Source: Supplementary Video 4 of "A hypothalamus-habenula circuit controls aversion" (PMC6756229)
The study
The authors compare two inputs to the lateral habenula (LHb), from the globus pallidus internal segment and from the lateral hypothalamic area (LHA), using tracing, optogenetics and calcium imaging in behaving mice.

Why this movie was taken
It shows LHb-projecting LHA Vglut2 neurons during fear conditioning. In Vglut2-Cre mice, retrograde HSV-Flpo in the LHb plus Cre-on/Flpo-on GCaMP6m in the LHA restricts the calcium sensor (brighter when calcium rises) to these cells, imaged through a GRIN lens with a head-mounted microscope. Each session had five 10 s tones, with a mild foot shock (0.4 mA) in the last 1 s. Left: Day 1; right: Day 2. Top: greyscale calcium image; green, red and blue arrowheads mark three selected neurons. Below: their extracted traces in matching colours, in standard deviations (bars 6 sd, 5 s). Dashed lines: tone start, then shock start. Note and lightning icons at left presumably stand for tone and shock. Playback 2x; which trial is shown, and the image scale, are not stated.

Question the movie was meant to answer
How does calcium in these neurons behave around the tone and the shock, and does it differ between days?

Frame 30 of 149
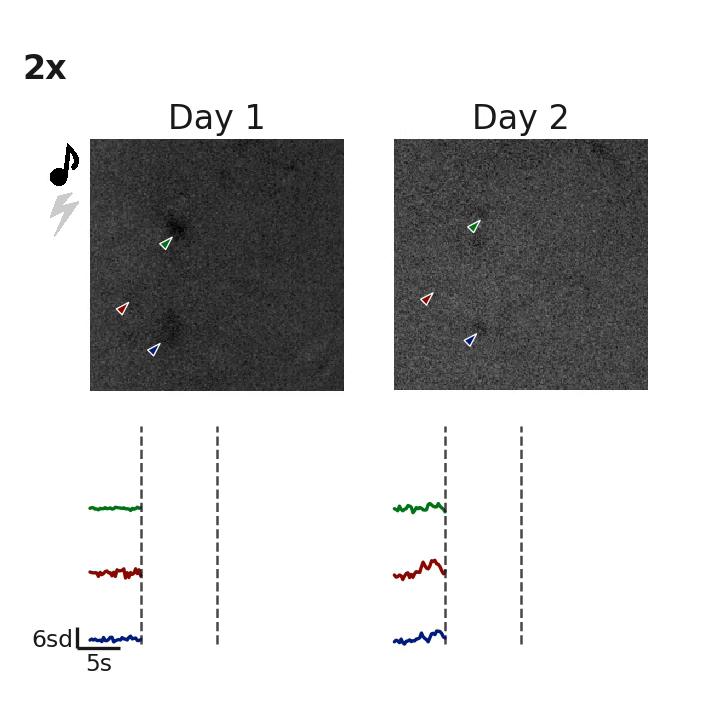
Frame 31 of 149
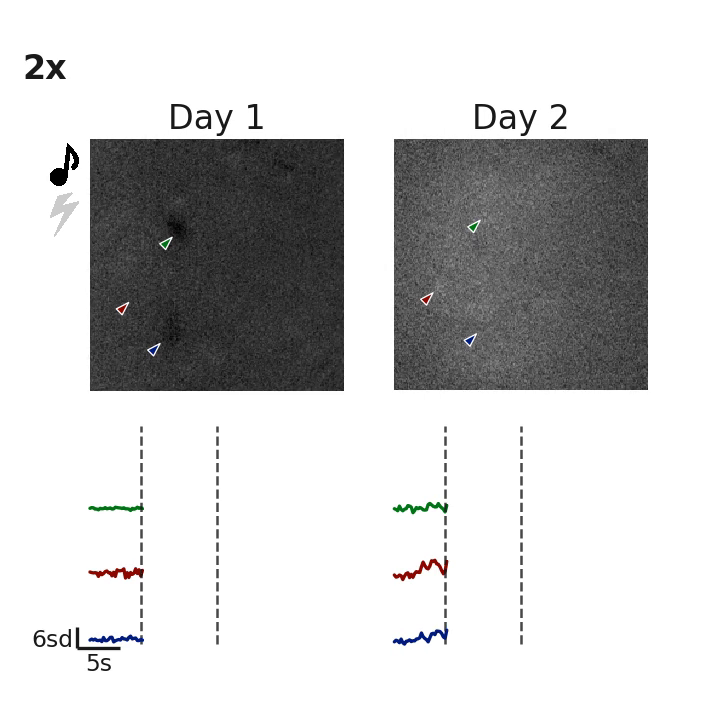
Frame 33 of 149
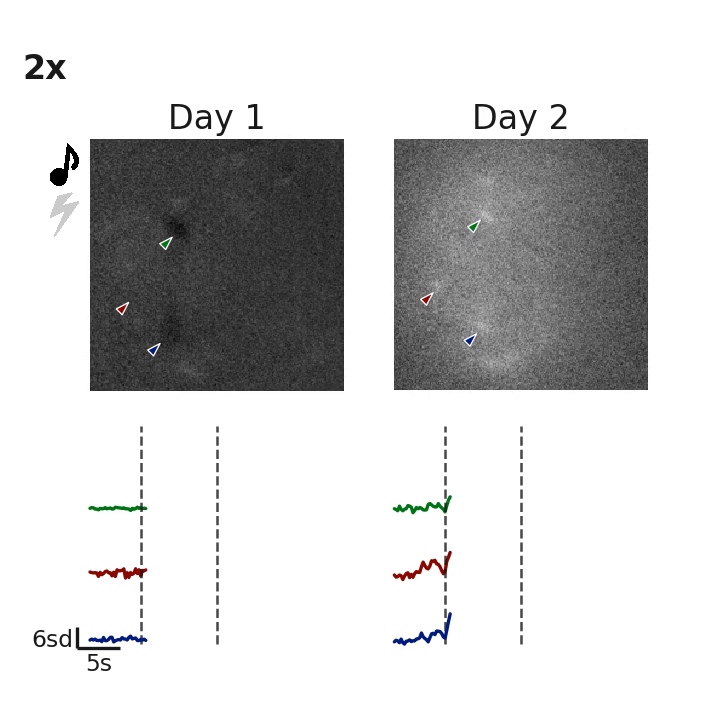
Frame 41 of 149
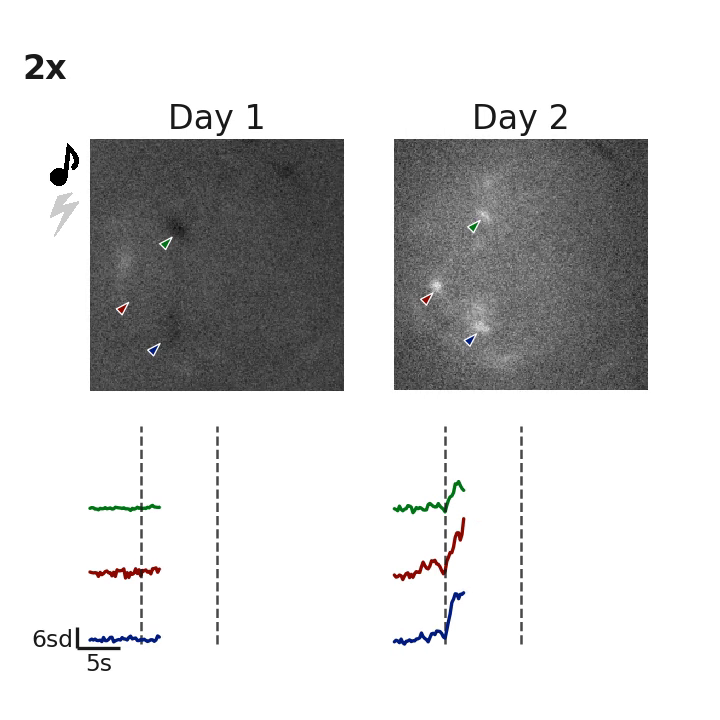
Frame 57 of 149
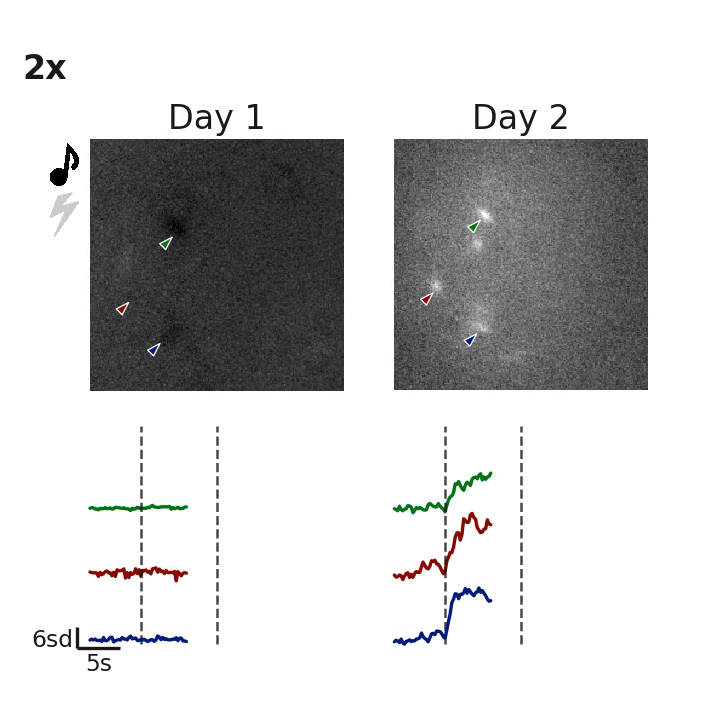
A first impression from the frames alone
The tone recruits habenula-projecting neurons on Day 2, while the marked cells on Day 1 stay flat to it. On Day 2 all three traces climb within about 0.6 s of tone onset. They resolve into distinct somata that outlast the initial haze, so calcium in the cells is likelier than movement alone. On Day 1 the marked traces stay flat through the whole tone and rise only at the shock. The within-day order of response (tone then shock on Day 2, shock only on Day 1) cannot come from separate sd scaling. Inference: the response has moved forward to the predictive cue, as in learned threat prediction. Sensitization, arousal or conditioned movement remain possible.

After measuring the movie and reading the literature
Tone activates aversion neurons on second day
In one mouse, three marked hypothalamic neurons that project to the habenula respond only to the shock in the Day 1 trial shown but respond within about half a second of the warning tone in the Day 2 trial, which is the result the source paper itself reports and plots.

Neurons in the lateral hypothalamic area that excite the lateral habenula respond to foot shock. Do they also come to respond to a tone that announces it? The first reader saw the three marked cells ignore the tone on Day 1 and respond to it on Day 2. That is correct, for one mouse and one trial per day.

On Day 2 all three traces leave baseline 0.2 to 0.6 s after tone onset and reach 14 to 16 sd before the shock. On Day 1 they average 0.0 to 0.3 sd in mid-tone and rise only at the shock. Grey levels at the cell bodies, minus a surrounding ring, agree. The image does not shift sideways by more than 1 px in the frames tested, and an imposed shift was recovered. Of the eight cells the paper numbers in this field, six respond to the tone on Day 2 and two do not; on Day 1 none clearly does, though one is marginal. The paper's session averages show the same six. Video 3, of a broader population, repeats the rise in three of three marked cells.

Not everything fits a clean switch. The Day 1 field brightens slightly in the tone. One blurred, unnumbered body rises then too. Two marked cells drift up before the Day 2 tone. In Video 3 one Day 1 cell rises slightly and another falls. The paper's own Day 1 average has a small tone step.

What is seen is a changed response in cells. The cause is untested here. Learning the tone-shock pairing is likeliest, because the tone response grows as the shock response shrinks over ten trials. Sensitization remains open: I found no unpaired group or neutral tone. Movement is less likely, since calcium is higher in freezing during the tone than in other freezing, but other movements were not excluded. The paper's 14 cells were picked for their tone response, so their growth is partly selected.

None of this is new. The paper cites this movie for the result, plots it in Figure 5 and appears to show this field in Supplementary Figure 8E. A similar rapid gain of cue responses was known in the habenula itself (PMC5469615). The finding is real, and it is the paper's own headline, so it scores low.

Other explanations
Sensitization or arousal after shocks, about 20%: for, no unpaired or neutral-tone control found, diffuse Day 2 glow; against, 14-cell average not activated by the first tone, and tone response grows while shock response falls, which sensitization does not readily predict.
Conditioned movement or posture, about 12%: for, glow at tone onset, and this pathway is active before movement (PMC10665817, abstract only); against, freezing-matched comparison in S8G, which covers freezing but not other movement. No behaviour in the movie, so not tested here.
Motion, focus or neuropil artefact, about 2%: lateral shift 0-1 px with a working positive control; ring-subtracted rises remain and cells differ in time course. A brief axial focus change at onset is not excluded, but cannot readily give seconds-long, cell-specific signals.
sd rescaling or an unrepresentative trial, about 1%: grey levels agree and session averages of the same field agree.

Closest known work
Nearest: PMC6756229 (source, opened): same finding, same cells; nothing in the main observation is left as new. 
PMC5469615 (opened in passages), nearest outside paper: in LHb Vglut2 photometry the tone at first does nothing, gains excitation within a few aversive pairings and persists a day. Same shift; differs in nucleus (target, not input) and bulk signal. 
PMC11041652 (opened in passages): LHb two-photon cue-punishment learning, unpaired group for in vitro recordings; different nucleus. 
PMC5606847 (opened in passages): LH-to-LHb needed for foot-shock excitation of LHb; no learned cue in the passages read. 
PMC10322719 (opened in passages): Esr1+ LHA-LHb neurons necessary for fear conditioning; subtype follow-up. 
PMC10665817 (abstract only): LH outputs active before movement initiation.

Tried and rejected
Motion: first cross-correlation was locked to the fixed arrowheads and is discarded; an earlier attempt crashed. Repeated with arrowheads filled in and a positive control: 0-1 px. 
Eight-cell count: first attempt in a check used wrong coordinates, about 15 px off and missing even the Day 1 shock responses; discarded. Refitted in a check, where the shock is recovered. The fit used cells 1, 2, 4, 6 (and 7 on Day 2) as anchors located by their responses, so those are not blind; cells 3, 5, 8 were placed by the fit alone. 
Haze, rescaling and repeated frames: rejected. Pre-tone drift as the cause: 1.5-2.9 sd against about 13. 
Text searches for unpaired, neutral-tone or sensitization controls: none found, weak evidence of absence.

